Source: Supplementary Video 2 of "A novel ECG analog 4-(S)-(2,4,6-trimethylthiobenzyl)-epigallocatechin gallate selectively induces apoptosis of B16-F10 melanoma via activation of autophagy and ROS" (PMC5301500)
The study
The authors make a series of synthetic analogues of green tea polyphenols and test how they affect autophagy, reactive oxygen species and survival in cancer and normal cells. One of these analogues is called JP8.

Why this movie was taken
It is the treated half of a pair; Video 1 shows cells without JP8. Live B16 mouse melanoma cells were infected with an adenovirus carrying the autophagy marker LC3 fused to both a red (mRFP) and a green (GFP) fluorescent protein, then kept in 20 µM JP8 for 12 h before filming. GFP is quenched in the acidic lysosome while mRFP is not, so LC3 on autophagosomes appears yellow (red plus green) and LC3 in autolysosomes appears red only. Single merged panel, live-cell imaging system. Images were taken every 5 s and the movie plays at 4 frames per second; 25 frames, so about 2 min. No clock or scale bar is visible in the frames supplied.

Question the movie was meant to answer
In cells given JP8, what yellow and red LC3 spots are present, and how do they behave over time?

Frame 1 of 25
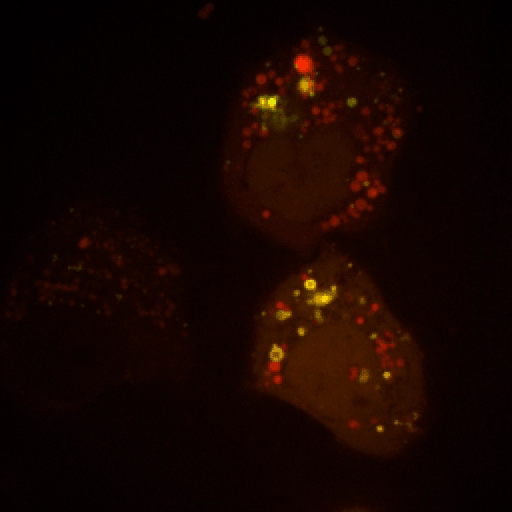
These B16 melanoma cells are running autophagy, in which LC3 is lipidated onto a growing double membrane that seals around cytoplasm as an autophagosome and then fuses with acidic lysosomes. The tandem tag reads that step: mRFP and GFP together mark LC3 in a non-acidic place, while mRFP alone marks LC3 that has reached acid. After 12 h in JP8 the pathway should be well past its first response, so the next two minutes probe how the existing compartments move, meet and acidify.

Both stages are already present, in proportions that differ between cells. The upper cell holds dozens of round mRFP-only bodies around its nucleus, one very large, so much of its LC3 has probably been delivered to autolysosomes; a few bright double-positive clusters remain. The lower cell has more double-positive structures, some sitting against mRFP-only ones. Two are rings, with LC3 on the rim of an unlabelled lumen, consistent with large autophagosomes or LC3 on another swollen vesicle. Its cytosol and nucleus also glow with diffuse, unconjugated LC3, probably from higher expression. The third cell expresses weakly and shows only small, faint puncta. One frame cannot separate faster formation from slower clearance, and adjacency is not yet fusion.

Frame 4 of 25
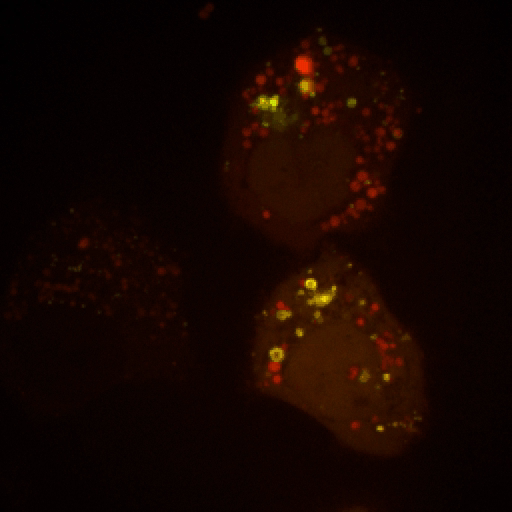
Over these 15 s the cells mostly jostle compartments they already had, and no LC3 structure clearly loses its GFP, so no new acidification is visible. The large mRFP-only bodies around the upper cell's nucleus hardly move, as expected for swollen autolysosomes in crowded cytoplasm. Smaller structures are livelier. At the lower cell's far end, tiny double-positive puncta shift into a short row, perhaps along a microtubule, though no track is labelled; the upper cell's bright cluster also rearranges slightly, and the small mRFP-only body beside the lower cell's smaller ring slides partway round its rim.

The lower cell's larger ring has a small bump on its rim that flattens within 5 s and is gone by 10 s, leaving the ring round. A small vesicle may have merged, moved away or left the focal plane; the frames cannot say which. This ring still abuts its mRFP-only neighbours with its GFP intact. Contact has therefore not led to detectable acidification, but acidification can lag behind fusion with lysosomes (PMC8732932), so this is too brief to indicate a block.

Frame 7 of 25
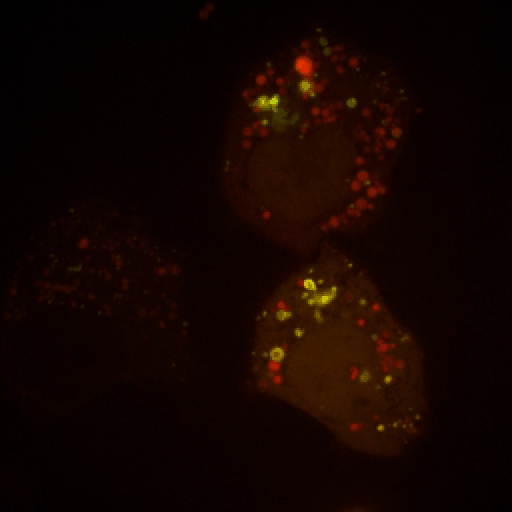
Both of the lower cell's ring-shaped LC3 compartments part from a small double-positive punctum in this interval, while neither ring loses its GFP. On each ring a bump appears at about 20 s: on the larger ring it faces the cell edge, on the smaller ring it lies away from the mRFP-only neighbour. By 30 s the smaller ring's punctum stands clear, while the larger ring's is joined to the rim by a faint bridge at most. Vesicles budding off the LC3-bearing membrane would look like this. So would small vesicles that had lain above or below the rings and slid out sideways, and no connecting neck is resolved well enough to decide. Either way the traffic here is outward from the rings, with no merging into them.

The smaller ring also stops being round and stretches toward the neighbouring bright cluster, so its membrane is flexible or it is tilting; no merged lumen is resolved. Its mRFP-only neighbour stays in contact.

The far-end puncta spread slightly along their row, while most of the upper cell's mRFP-only bodies keep their places, so mobility still favours the small structures.

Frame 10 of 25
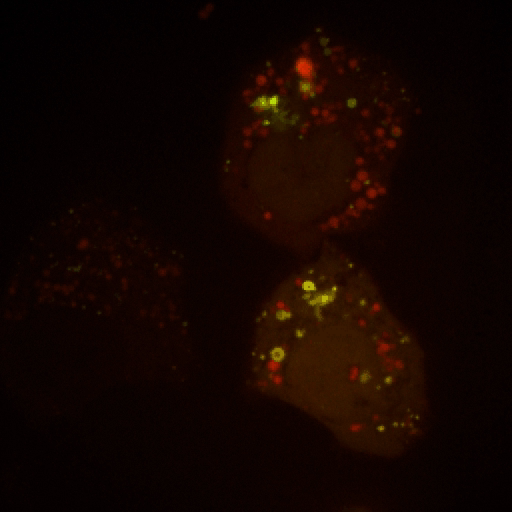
The lower cell's ring-shaped compartments move away from the puncta that left them, and still no compartment visibly turns mRFP-only. The larger ring stays round, with GFP on its rim and its mRFP-only neighbours touching. Its punctum is now clearly separate, drifts further off and brightens, so it has not been taken back. The smaller ring's punctum drifts away too and dims almost to nothing, probably by leaving the focal plane.

The smaller ring stays stretched toward the bright cluster. Its dark lumen shifts within it, at one point making it look like a horseshoe. An open phagophore closing could look similar, but the ring was round earlier and the lumen is near the limit of resolution, so a deforming or tilting vesicle fits at least as well.

In the upper cell most mRFP-only bodies hold their places. The double-positive body beside the largest of them loses both mRFP and GFP over these 15 s, faster than bleaching of the rest of the cell explains. Acid would take the GFP and spare the mRFP, so this is not quenching; the body is more likely starting to leave the focal plane.

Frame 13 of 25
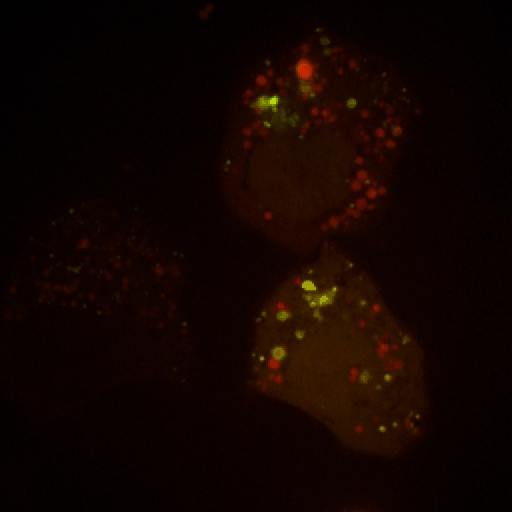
In the upper cell the largest mRFP-only body, probably a swollen autolysosome, slides toward the nucleus by about a sixth of its own diameter, onto the place of the double-positive body beside it. That body meanwhile loses nearly half of both its mRFP and its GFP. Acid quenches GFP and leaves mRFP, so this joint loss is not acidification. The large body gains no mRFP beyond what bleaching predicts, so its neighbour's LC3 has not visibly been delivered into it. The two are more likely sliding past each other in depth.

The lower cell's larger ring keeps its GFP, but its lumen blurs and its rim dims, and the mRFP-only body below it edges closer and indents its outline. A vesicle pushed slightly through the focal plane would explain this without sealing or filling. The smaller ring's lumen shows partway through and is lost at the end, while the body stays elongated.

At the far end the row of puncta breaks up. An mRFP-only body that had been faint beside its outer end brightens there, so autophagosome-like and probably autolysosomal compartments share this region; no fusion is resolved.

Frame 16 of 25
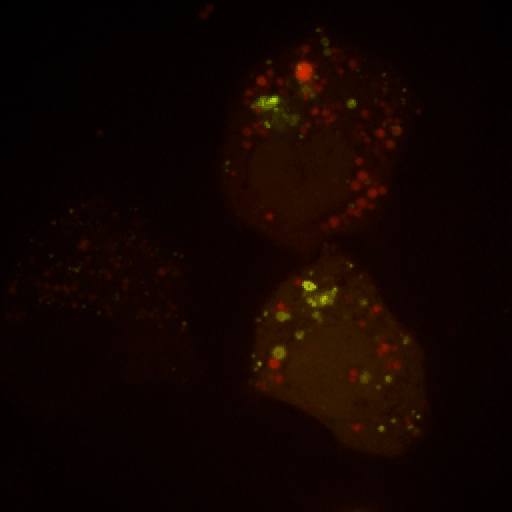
The autophagic compartments hold their acid status while two contacts tighten in the lower cell. The mRFP-only body below the larger ring presses to its closest approach at 70 s, with their centres nearly a fifth nearer than at the start, and in the same frame the ring's dark lumen vanishes; only a hint of it returns at 75 s. The ring stays GFP-positive, and no mRFP is gained by it. Being pushed through the focal plane explains this more simply than mixing of contents, although a contact that has not yet led to acidification cannot be excluded.

Near the cell edge, the punctum that left this ring runs further along the margin and meets a second, fainter double-positive punctum, touching it by 75 s. These two small vesicles approach each other over about 10 s.

In the upper cell, the double-positive body beside the largest mRFP-only body keeps fading in both mRFP and GFP, which supports loss from the focal plane. Another body at the cell's side carries an mRFP-rich mixture of both signals and has done so from the start. It could be a weakly acidic autolysosome, since this kind of GFP still emits at pH 6.0 to 6.5 (PMC4207750), or two overlapping vesicles.

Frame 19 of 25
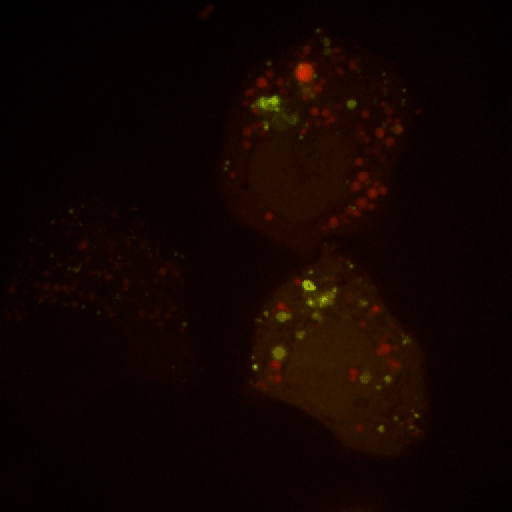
The two kinds of compartment stay separate even where they touch, and no double-positive body turns mRFP-only over these 15 s. The lower cell's larger ring looks solid and keeps its GFP. The mRFP-only body pressed beneath it abruptly loses about a third of its signal in the last 5 s, while the next mRFP-only body along is unchanged. The ring gains no mRFP at that moment, so content has not visibly passed into it. A shift out of focus is the simplest reading; release of content elsewhere is possible but unsupported.

Near the cell edge, the punctum that left this ring and the fainter one it met become a single bright spot by 85 s. They may have fused, or may simply overlap below the resolution of the images, and the spot then rests at the edge.

The smaller ring is still elongated and shows its dark lumen clearly again by the end, so it remains a vesicle with LC3 around its edge. The bodies in the cluster beside it stay bright to their centres.

In the upper cell, the intermediate body's GFP holds steady while its mRFP only bleaches, so it is not acidifying further.

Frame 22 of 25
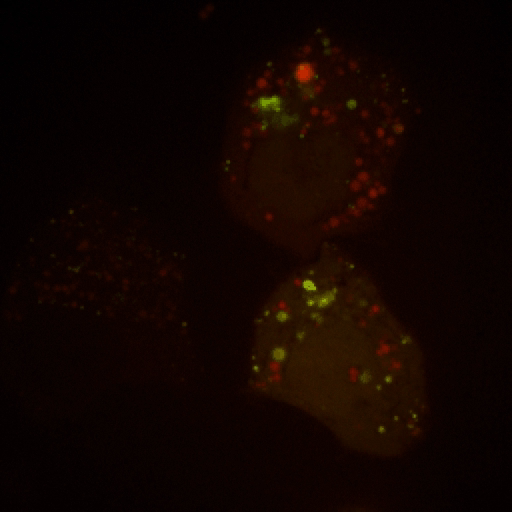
The lower cell's compartments go on shifting while keeping their acid status: over these 15 s no double-positive body visibly becomes mRFP-only. The former larger ring stays filled-looking and GFP-positive. The mRFP-only body beneath it draws back toward its first position, so the closest contact has ended without GFP loss. It does not regain the mRFP it lost at 90 s, so movement through focus remains likely but is not confirmed by a return. The smaller ring stays elongated beside its mRFP-only neighbour, and its dark lumen narrows and becomes hard to see within 5 to 10 s. Such flicker is at the limit of resolution and says little about its contents.

Near the far end, an isolated mRFP-only body that had been dimming fades until it is lost. mRFP survives acid, and degradation would probably take longer, so the body has most likely left the focal plane.

The upper cell's intermediate body keeps a steady GFP signal alongside its mRFP. One weakly acidic compartment and two overlapping vesicles both remain possible, but progressive acidification is not seen.

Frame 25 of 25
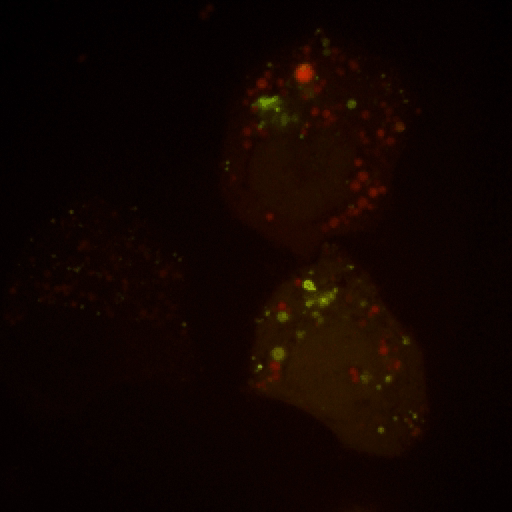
The lower cell's compartments keep their acid status to the end: the filled-looking larger ring and the elongated smaller one remain GFP-positive beside their mRFP-only neighbours, with no clear conversion after two minutes of contact. On the far side of its nucleus, a lobed mRFP-only group becomes more compact within 5 to 10 s. Its total signal falls as well, by more than bleaching predicts, so a lobe slipping out of focus fits better than autolysosomes merging, which should keep the signal. The bright spot at the cell edge moves slightly back inward and, in the last frame, shows a second fainter lobe, so the two puncta that met there may only have been touching.

In the upper cell, the double-positive body beside the largest mRFP-only body is almost gone in both signals, the intermediate body still carries both, and the mRFP-only bodies hold their places. The abundant mRFP-only pool suggests that much LC3 had reached acidic compartments before filming, while the persistent double-positive pool may reflect continuing formation, slow fusion or poor acidification. Two minutes is too short to separate these, and attributing the pattern to JP8 needs the untreated cells.

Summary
Autophagy lipidates LC3 onto membranes that become autophagosomes, which then fuse with acidic lysosomes. Acid quenches the tag's GFP while mRFP persists, so mRFP-only bodies record past delivery. At 0 s the upper cell already holds dozens of these bodies around its nucleus. The lower cell has more double-positive structures, including two rings, and the third cell expresses weakly. Between 20 and 35 s each ring parts from a small double-positive punctum, and the smaller ring elongates and stays so. The larger ring's lumen fades from about 50 s and is lost at 70 s, as an mRFP-only neighbour presses closest; the ring keeps its GFP and the neighbour later dims and draws back. Its former punctum meets another at the cell edge by 75 s. Most mRFP-only bodies hold their places, but the upper cell's largest slides about half its diameter toward the nucleus, and the double-positive body beside it fades in both signals. No compartment clearly converts to mRFP-only. Diffuse mRFP falls by nearly 40% and GFP by less than 20%, probably by bleaching, so structures become relatively GFP-rich, which could hide slight acidification.

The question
The movie answers partly. Both spot types are present throughout (frames 1 to 25): mRFP-only bodies, probably autolysosomes, dominate the upper cell, while the lower cell mixes these with many double-positive structures, probably autophagosomes. Small puncta leave larger bodies, move, meet and separate (frames 5 to 25), whereas larger bodies mostly stay near one another. Contacts last up to two minutes without clear fusion or GFP loss (frames 1 and 25, lower cell). The mRFP-only pool suggests that LC3 had reached acid earlier, so acidification is not wholly blocked, but the movie shows no flux rate. In untreated cells (Video 1), the LC3 spots are mainly compact and double-positive, with only a few faint mRFP-rich specks and no comparable field of mRFP-only bodies. That contrast fits more LC3 delivery to acid, or slower clearance of it, with JP8, but rests on about three cells per movie with different expression and display.

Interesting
First, the two rings each part from a small double-positive punctum within the same 15 s (frames 5 to 8). They could be budding LC3-bearing vesicles, or vesicles sliding out from above or below; the separation is clear, its origin uncertain. Fast z-stacks with a membrane marker would decide.

Second, the upper cell's largest mRFP-only body moves toward a double-positive body that fades steadily, most strongly between frames 7 and 16. Because mRFP goes as well as GFP, and the large body gains no mRFP, this is probably movement out of focus, not fusion with quenching. Fast z-stacks with a lysosomal membrane marker, with and without bafilomycin, would test it.

Third, the lower cell's rings keep GFP, and the larger one later looks filled. They could be large autophagosomes turning in focus, or swollen single-membrane vesicles that acquired LC3 directly. Correlative electron microscopy would help. So would comparing ATG13 loss, which spares single-membrane conjugation, with the ATG16L1 K490A mutant, which lacks it but retains canonical autophagy (PMC9082624).

Fourth, the upper cell has many mRFP-only bodies and the lower cell brighter diffuse LC3. The difference is clear but rests on two cells. It could reflect different delivery rates, time since infection or viral dose. Stable low-level expression, with hours of tracking and lysosomal inhibition, would test this.

